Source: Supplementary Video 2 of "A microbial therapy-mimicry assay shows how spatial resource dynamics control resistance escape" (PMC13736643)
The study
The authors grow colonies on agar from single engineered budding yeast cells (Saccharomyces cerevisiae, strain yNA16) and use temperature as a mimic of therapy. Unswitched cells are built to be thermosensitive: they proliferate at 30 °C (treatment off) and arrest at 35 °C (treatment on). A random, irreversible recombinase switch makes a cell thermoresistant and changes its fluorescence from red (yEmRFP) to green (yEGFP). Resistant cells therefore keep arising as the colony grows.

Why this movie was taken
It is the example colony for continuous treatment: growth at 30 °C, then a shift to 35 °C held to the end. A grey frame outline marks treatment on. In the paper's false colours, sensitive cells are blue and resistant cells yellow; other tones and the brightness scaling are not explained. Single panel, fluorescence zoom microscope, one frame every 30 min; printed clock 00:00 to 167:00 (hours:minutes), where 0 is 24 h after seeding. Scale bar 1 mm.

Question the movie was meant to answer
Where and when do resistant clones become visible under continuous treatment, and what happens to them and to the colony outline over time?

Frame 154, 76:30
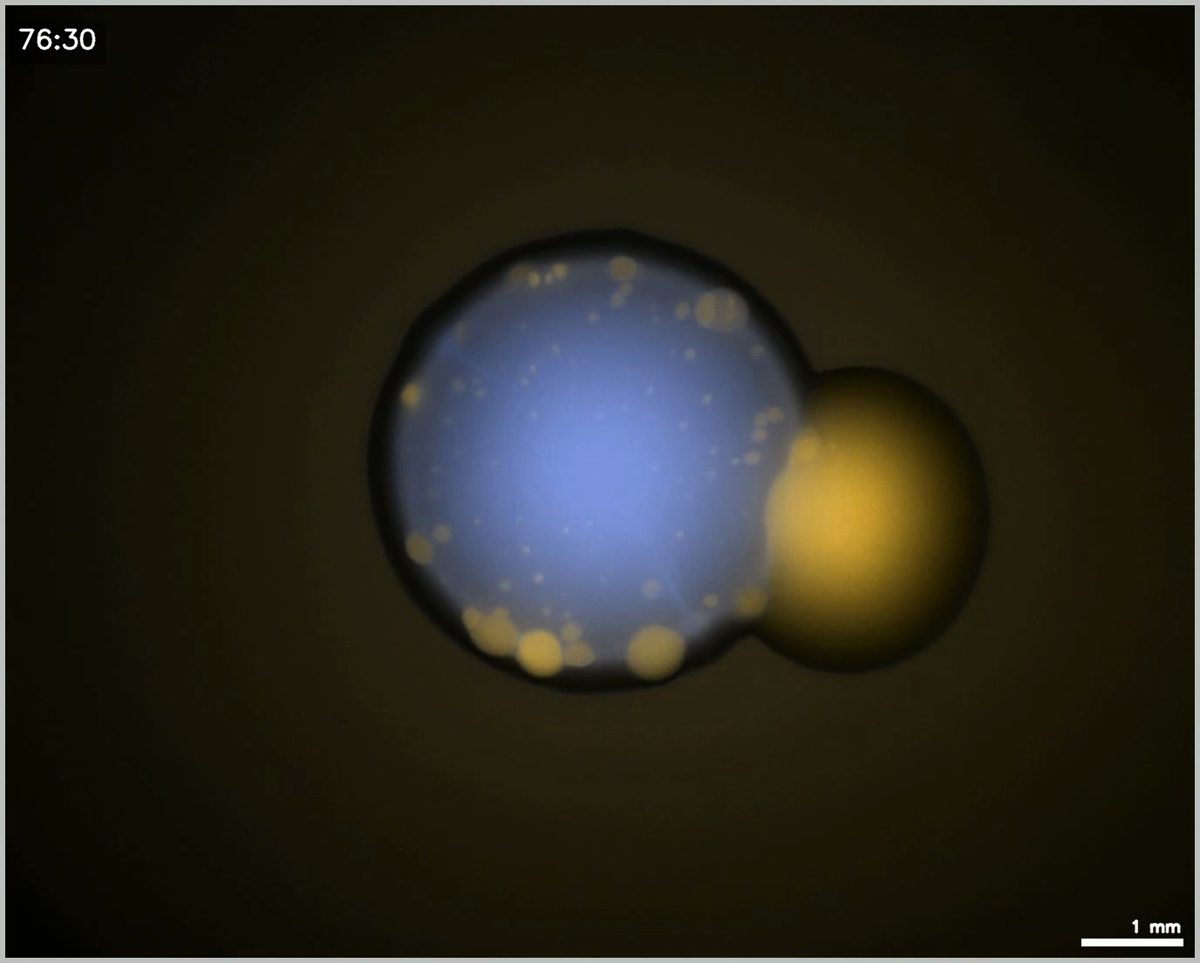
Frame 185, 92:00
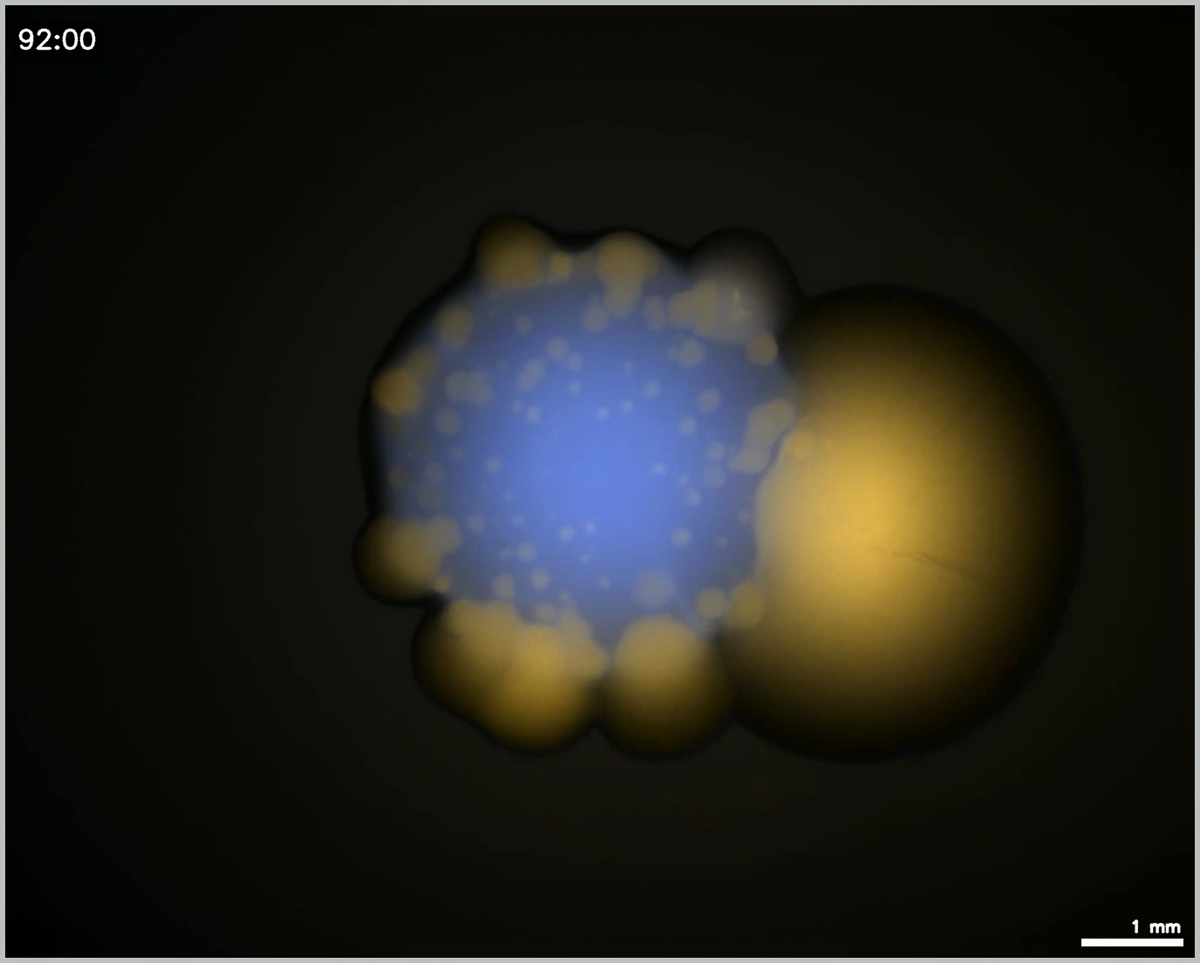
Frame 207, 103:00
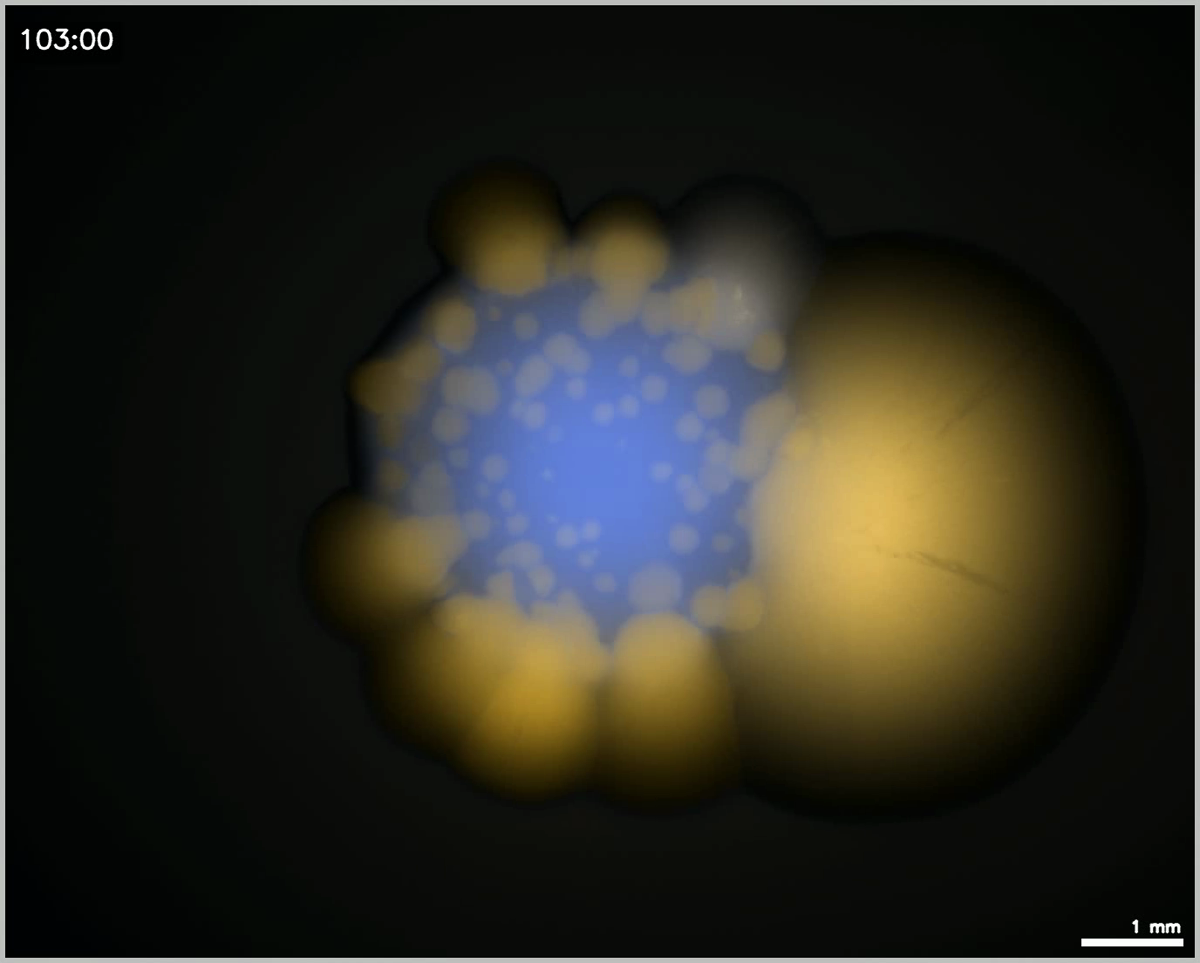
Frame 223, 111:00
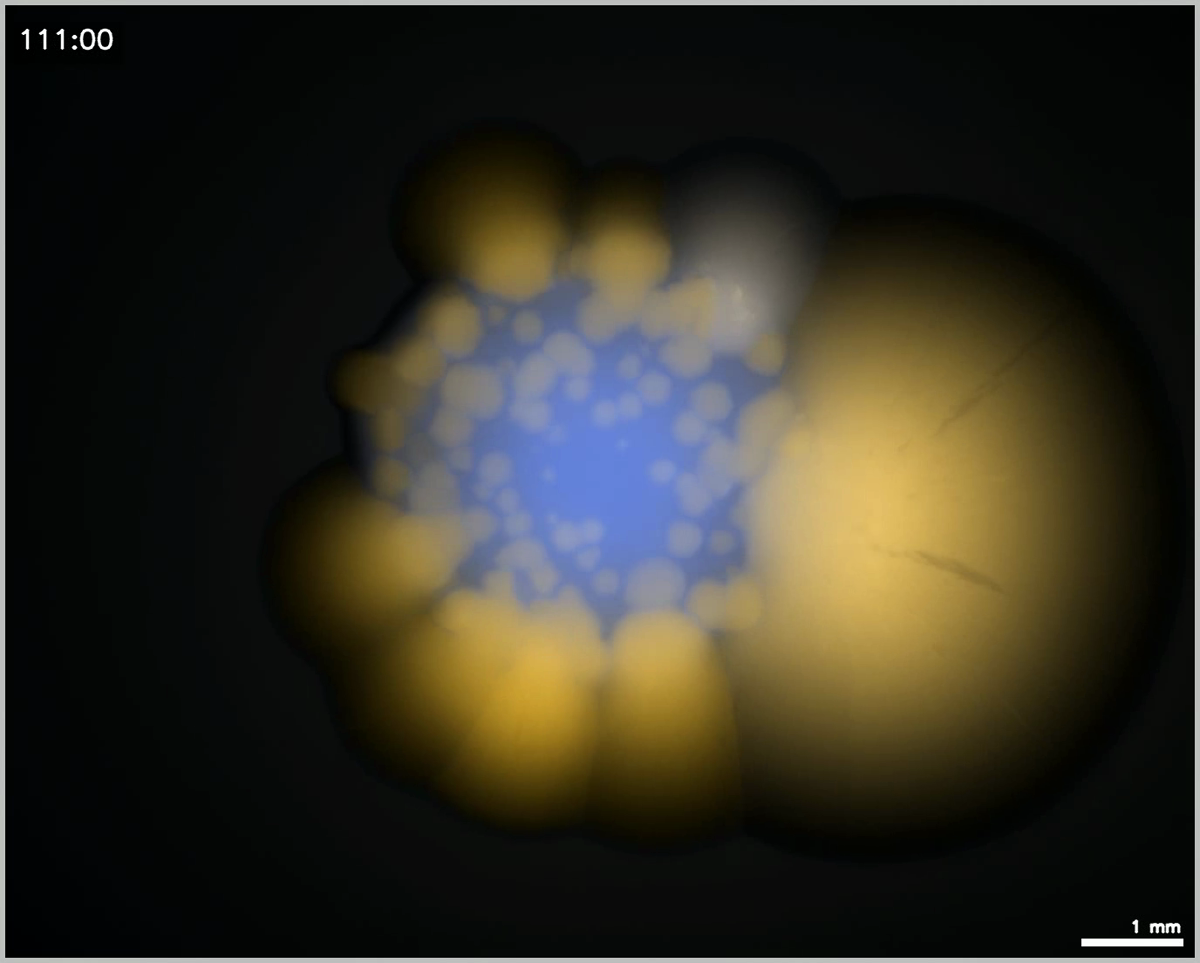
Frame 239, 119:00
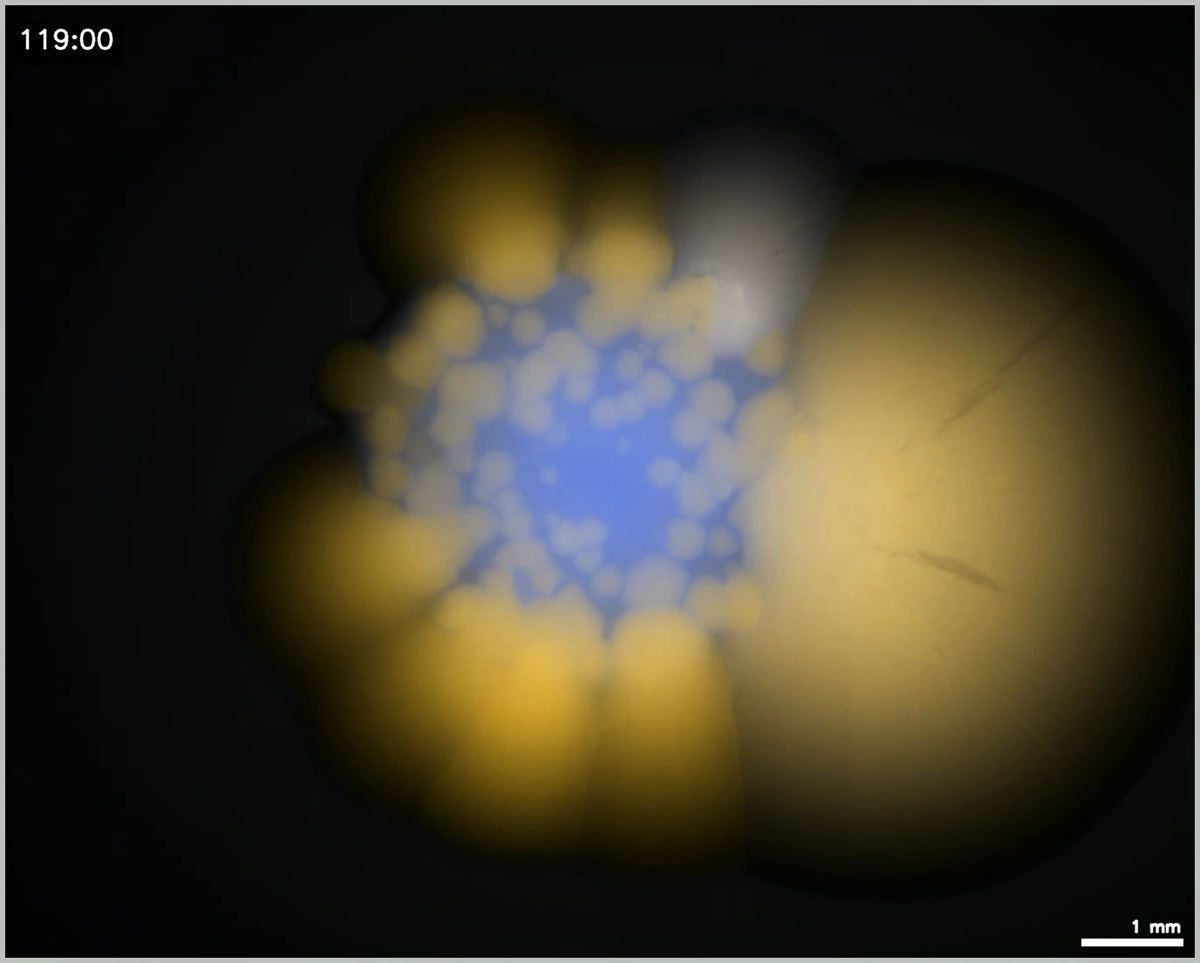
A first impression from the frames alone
A heat-proliferating lobe with an atypical, heritable reporter state. Seen: one lobe is pale or greyish from its escape at about 84:00. It stays pale over open agar, keeps sharp borders and later shifts further toward the sensitive-channel tone. Its partner in the original patch keeps the ordinary resistant tone. The pale lobe expands about as fast as neighbouring resistant lobes. By design, heat resistance should come with the change from yEmRFP to yEGFP. Inference: growth and reporter may be uncoupled here, through an incomplete or single-copy recombination, weak yEGFP, ploidy change, or a spontaneous heat-resistance mutation without the switch. That would be a second route to resistance.

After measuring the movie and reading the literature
Some heat-resistant yeast clones keep the "sensitive" colour
In yeast colonies built so that heat resistance should replace a red label with a green one, 6 of 17 measured resistant outgrowths showed both label colours at once, and the one in question spread at normal speed; the genetic cause is untested.

The pale lobe is real, and it was a distinct clone before it escaped. Two neighbouring foci appear at the upper-right rim at 56-62 h; the right one is dimmer from the start and is divided from its partner by a straight seam. It reaches open agar at about 81-85 h and spreads at 32-38 µm/h, as fast as ordinary lobes.

Lobes are domes, so colour changes with distance from the edge. I therefore unmixed the two display colours and compared lobes at equal depth. Ordinary golden lobes have essentially no sensitive-channel signal near their fronts. The pale lobe has plenty, with about half the golden resistant-channel signal: 0.45-0.56 at 122-130 h. Its tone is nearly flat across the lobe and steps at both borders, unlike a mixture with arrested sensitive cells. The later blue drift is shared by the big right lobe, so it says nothing special about this clone.

The lobe is not alone. Of 17 lobes measured in five movies, 11 are golden, four tan (about 0.66-0.90 of golden green, weaker red) and two grey (about half green). The tan lobes are in this movie, MOESM16 and MOESM6; the second grey one is in MOESM4. Both lobes measured in MOESM15 are golden and match each other.

The first reader's suspicion that reporter and growth are uncoupled is partly right. Resistance without any switching is unlikely, because sensitive fronts have no green by this measure. The cause is untested. The construct allows incomplete outcomes: Cre removes the red gene and turns on one GFP plus R recombinase; R repairs CDC26 and turns on a second GFP. R made without Cre excision would give resistant, fully red, half-green cells. Half green fits both grey lobes. Full red does not fit the only direct test: in MOESM4 the lobe has 0.33-0.42 of the red of the nearby sensitive rim, although that rim is older. A cell with two red cassettes that switched one would keep part of its red and most of its green, roughly like the tan lobes, but their ratios drift with time and their red is below one half. Display scaling is unexplained, so no exact gene dose can be claimed.

The paper treats resistance as one red-to-green state and segments only sensitive, resistant and background. I found no mention of two-colour clones in what I read; figure images were not available. The same group's single-recombinase system is the nearest work opened.

The finding concerns the fidelity of an engineered mark, and does not overturn the paper's conclusions: these clones resist and escape like the others. Raw two-channel images, single-cell microscopy, and PCR of the loxP, CDC26 and HIS3 sites with a ploidy check would decide.

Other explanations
1. Heat resistance with no switching at all, about 3%. Needs: no GFP above sensitive level. Came out against: both grey lobes have about half golden yellow, while sensitive fronts read y about 0 at the same depths.
2. Mixture of resistant and sensitive cells, about 5%. Needs: single cells of one colour each; cannot be run. Against: blue share nearly even with sharp edges, sensitive cells arrest at 35 °C and would be diluted as the lobe spreads, and it starts as one focus.
3. Display gain, thickness or glow as the whole cause, about 5%. For: brightness scaling changes, the tan lobe drifts blue too, and golden lobes near the blue core pick up glow (for example b=0.09 at 90 px, frame 230; 0.28 at one point in MOESM4). Against: away from the core, golden lobes in the same frames at the same depth have b about 0. Control: an apparently dim MOESM15 lobe equals its bright neighbour once depth-matched (0.20 v 0.21 at 70 px).
4. Red autofluorescence, pigment, or another heritable change in physiology, about 12%. The yJK19 ancestor is W303, often ade2 (general knowledge; status here not found). Pigment could also dim green. Against: only some clones in one colony show it, and speed is normal. Not testable here.

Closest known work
Nearest opened: PMC9789051 (passages). Same laboratory; its strains descend from yJK19 in W303; Cre-loxP red-to-cyan synthetic mutation in yeast colonies. Same: fluorescence-coupled synthetic mutation. Different: a single recombinase, and the passages read mention no two-colour clones. Left as new: two-colour resistant lobes (6 of 17) in the heat-resistance strain. Not opened, abstracts only: PMC3434021 (red-to-green Cre mouse with a 'pink' line), PMC4099177 (dual reporter pig), PMC13101479 (Cre-lox leak in E. coli), PMC8113245 (recombinase cascades). Leaky or incomplete recombination is a known kind of behaviour (general knowledge).

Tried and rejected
Whole-lobe colour comparison without depth matching was dropped because yellow rises steeply from the front. First front-tracking run failed at the frame border, redone. Main-movie ratios for frames 215-235 in a check discarded as failed region picks. A supposed dim one-copy golden class in MOESM15 vanished after depth matching. Late blue shift of the grey lobe as a change in the clone: rejected, the tan lobe shifts too.
Against my reading: grey/sensitive red 0.33-0.42 in MOESM4; tan/golden yellow not constant (0.90 falling to 0.72 in MOESM6); tan red below one half of sensitive red; grey/tan blue depends on depth and time (2.0-3.2); tan blue relative to golden yellow rises with time (0.11-0.20 to 0.30-0.36 in MOESM16) (all).

